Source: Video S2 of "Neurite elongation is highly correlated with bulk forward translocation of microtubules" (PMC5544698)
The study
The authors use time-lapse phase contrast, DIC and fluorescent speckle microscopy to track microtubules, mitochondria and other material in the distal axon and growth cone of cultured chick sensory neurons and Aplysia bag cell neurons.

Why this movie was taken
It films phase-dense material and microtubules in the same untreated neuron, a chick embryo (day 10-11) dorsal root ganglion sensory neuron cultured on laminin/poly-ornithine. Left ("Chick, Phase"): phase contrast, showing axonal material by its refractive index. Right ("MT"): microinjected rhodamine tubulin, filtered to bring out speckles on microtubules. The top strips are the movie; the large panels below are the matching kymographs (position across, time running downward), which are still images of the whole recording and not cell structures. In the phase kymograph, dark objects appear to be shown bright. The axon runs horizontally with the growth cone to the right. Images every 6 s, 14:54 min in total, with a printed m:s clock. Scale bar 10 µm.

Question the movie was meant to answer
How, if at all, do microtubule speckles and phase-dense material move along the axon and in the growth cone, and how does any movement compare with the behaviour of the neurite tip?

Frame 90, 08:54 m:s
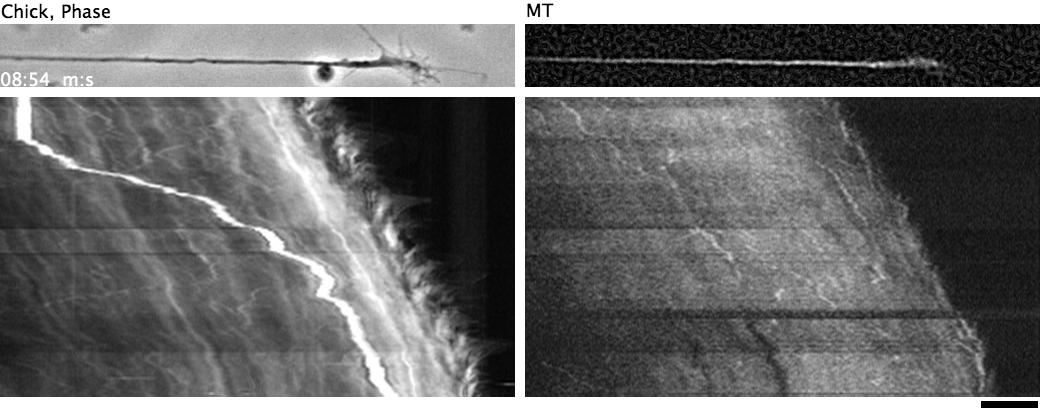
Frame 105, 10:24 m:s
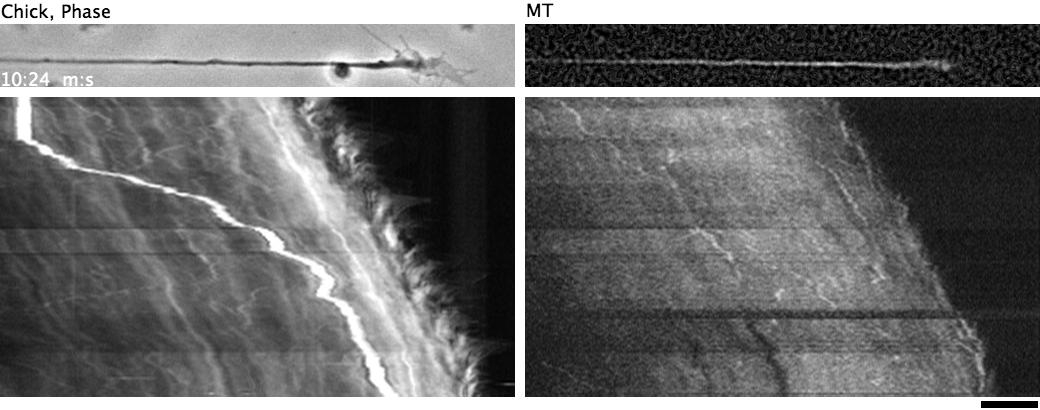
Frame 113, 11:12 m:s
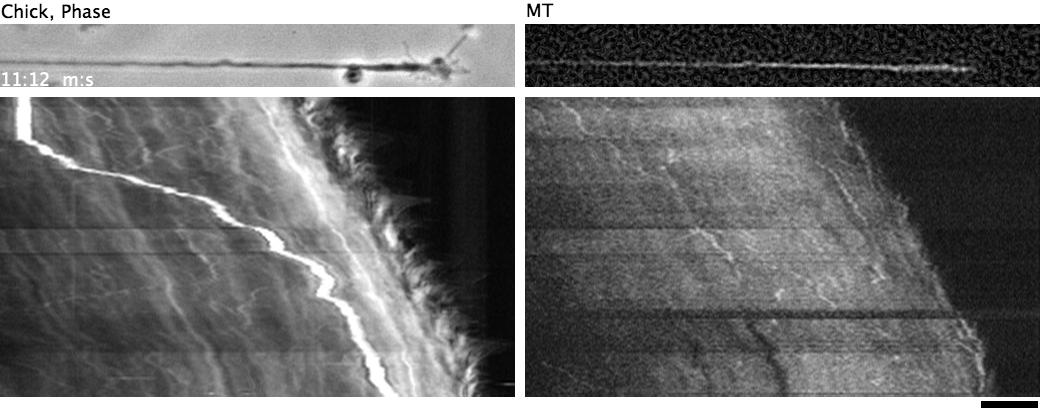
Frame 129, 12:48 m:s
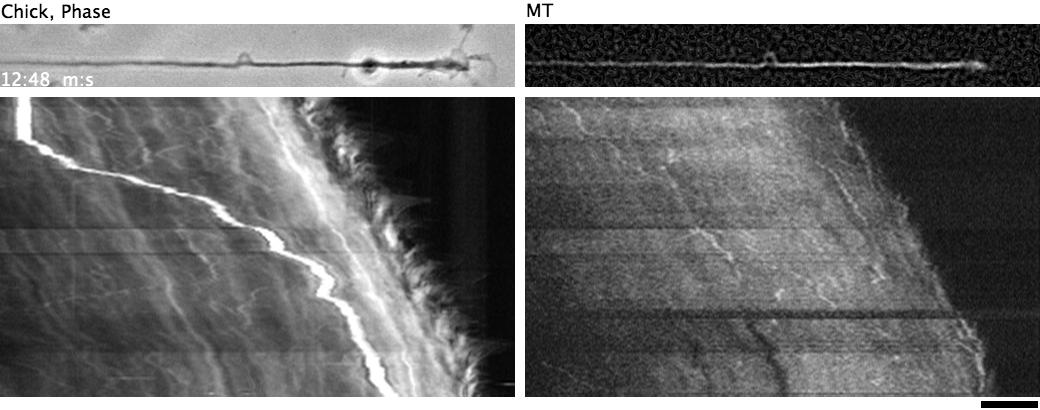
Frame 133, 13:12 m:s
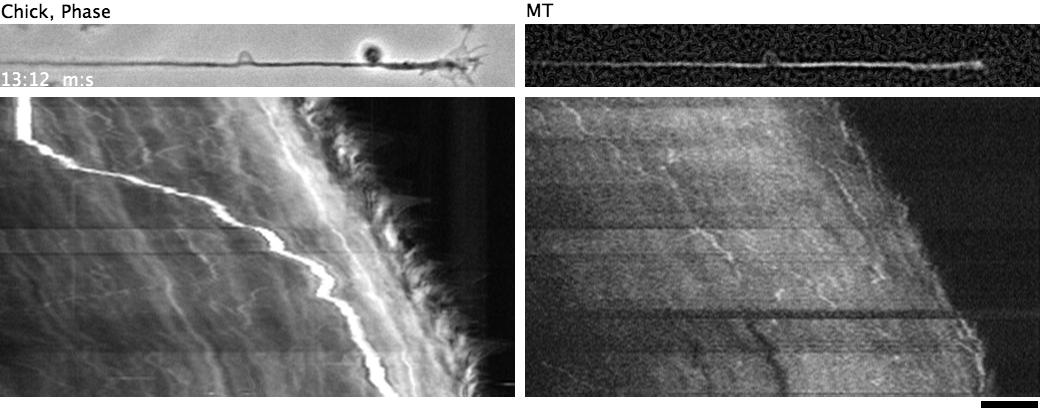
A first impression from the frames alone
The intact axonal microtubule bundle buckles into a narrow loop that travels with the shaft and does not relax. Seen: a slight bump near 08:54 becomes an arch by 12:48, then grows taller and narrower while moving toward the tip, with tubulin along its curve. A dark, forward-slanting streak in the tubulin kymograph matches the bundle leaving the sampled line. Established: in sensory neurons pulled by their growth cones the shaft is usually thought to be under tension, which should straighten a slack loop. Inference: this segment is locally slack or compressed, so material arrives from behind faster than it leaves ahead. That points to pushing or proximal sliding as well as traction at the tip. The loop stores excess microtubule length that a tip-only measurement would miss.

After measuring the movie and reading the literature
Part of an axon's microtubule bundle forms loop
In one growing chick sensory axon, a large part of the microtubule bundle peeled away at one spot and bowed into a narrow loop that rode forward with the axon, while the rest stayed straight underneath.

What could not be tested comes first. The movie gives no measure of force or motors, no marker ahead of the loop could be followed, and tubulin speeds do not show material piling up. The cause of the loop is open.

The loop itself is real: one event in one neuron. A slight bend appears by frame 90, and by the end a hairpin about 2.5 µm tall and 2 µm wide stands out from the shaft in both phase and tubulin. It advances about 10 µm in six minutes, level with a dense marker 35-38 px behind. Height still rises from 11 to 14 px after focus is recovered at frame 129, then stops, and the loop has not relaxed when the film ends. Drift or splicing does not explain it.

The first reader's anatomy needs correcting. The axon did not bow as one cable. Under the arch a straight strand runs on without a break, and it still holds tubulin, 0.47-0.57 of the proximal shaft; each loop arm holds on average 0.44-0.47. Together they match the proximal shaft but only 0.72-0.78 of the brighter distal shaft, so 'half' is approximate. The dark kymograph streak is this partial loss from the shaft line.

A straight neighbour means the shaft as a whole need not be slack, and could still be under tension. Only one strand holds excess length, about 3.8 µm by an arch model. Convergence has mixed support. Phase texture at frames 112-128 moved at 190 µm/h behind and 69 further ahead, and the microtubule tip slowed after frame 125. But tubulin shows no clear deficit ahead, phase shows none at frames 88-108, a similar phase contrast predates the bump, the nearer window is ambiguous, and the loop-to-tip distance ended where it was at frame 105. Unequal sliding or assembly within the bundle is as likely. Rotation of an out-of-plane loop into view may contribute, as focus was poor at frames 111-126. A fasciculated branch of the same cell is not excluded.

Fig. 2A shows the loop at 15 min without comment; the text search and supplement have no mention. Stills of four other movies show none, a weak negative. The nearest opened paper describes microtubules leaving axonal bundles and curling at this scale, mostly in mutants and pathology. What is left as new is a live, orderly sub-bundle loop in one untreated growing axon. Photobleached marks on both strands, either side of such a loop, would decide the cause.

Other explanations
1. Unequal sliding or polymerisation within the bundle without net axial compression (0.4): for, straight neighbour, constant distance to the marker behind, no tubulin speed deficit; against, phase contrast at f95-128.
2. Loop formed earlier out of plane and rotated into view (0.25 as a contributor): for, focus lost at f111-126, loop blurred before f129, attached bead seen on both sides of the shaft; against, height rose from 11 to 14 px in good focus.
3. Two fasciculated neurites unzippering (0.15): for, a clear phase lumen at f129-136; against, both strands carry injected tubulin, and injection normally labels one cell (inference). A branch of the same cell is not excluded. The tubulin sum does not decide, since it depends on the reference.
4. Side branch, filopodium or bleb (0.05): both feet join the shaft, tubulin lines both arms and is reduced in the shaft below.
5. Drift, splice or display artefact (<0.02): both channels agree, debris static, no duplicate frames.
6. Phototoxic local disorganisation: not testable here.

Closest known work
NEAREST: PMC6842214 (opened at passages), review of local axon homeostasis: axonal microtubules can buckle or leave the bundle and curl with diameters of 1-3 µm, mostly under mutant, ageing or injury conditions. Same: departure from the bundle and curvature scale (this loop is about 2 µm wide). Left as new: one ordered sub-bundle loop, live, in an untreated growing chick axon, riding with bulk flow beside a straight strand.
PMC5399302 (opened at passages): C. elegans dhc-1 mutants form loops by buckling and twisting at the dendrite tip, growing to about 2.2 µm. Same: size, live buckling. Differs: dynein mutant, dendrite tip.
PMC5478281 (opened at passages): axon tension controls zippering and unzippering of adjacent shafts. Same: strands parting into a closed loop. Differs: whole axons and network tension; it is the nearest print for rival 3.
PMC3823856 (abstract opening only): Drosophila bulk translocation; no loop mentioned there.
Searches match only titles and abstracts of open papers; the last planned search, on loops protruding from shafts, could not be run.

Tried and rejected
First loop tracker was unstable, with bead and focus changes; replaced by flank-line geometry. Cross-correlation on the published kymographs was too noisy for strain. Tracks of markers ahead jumped to the bead or weak texture and were dropped. A claim that tubulin is conserved across the split was dropped after checking against the distal shaft (0.72-0.78) as well as the proximal (0.94-1.01). Contour comes from an arch model with no error bar. No tool calls remained for further tests after the first draft.

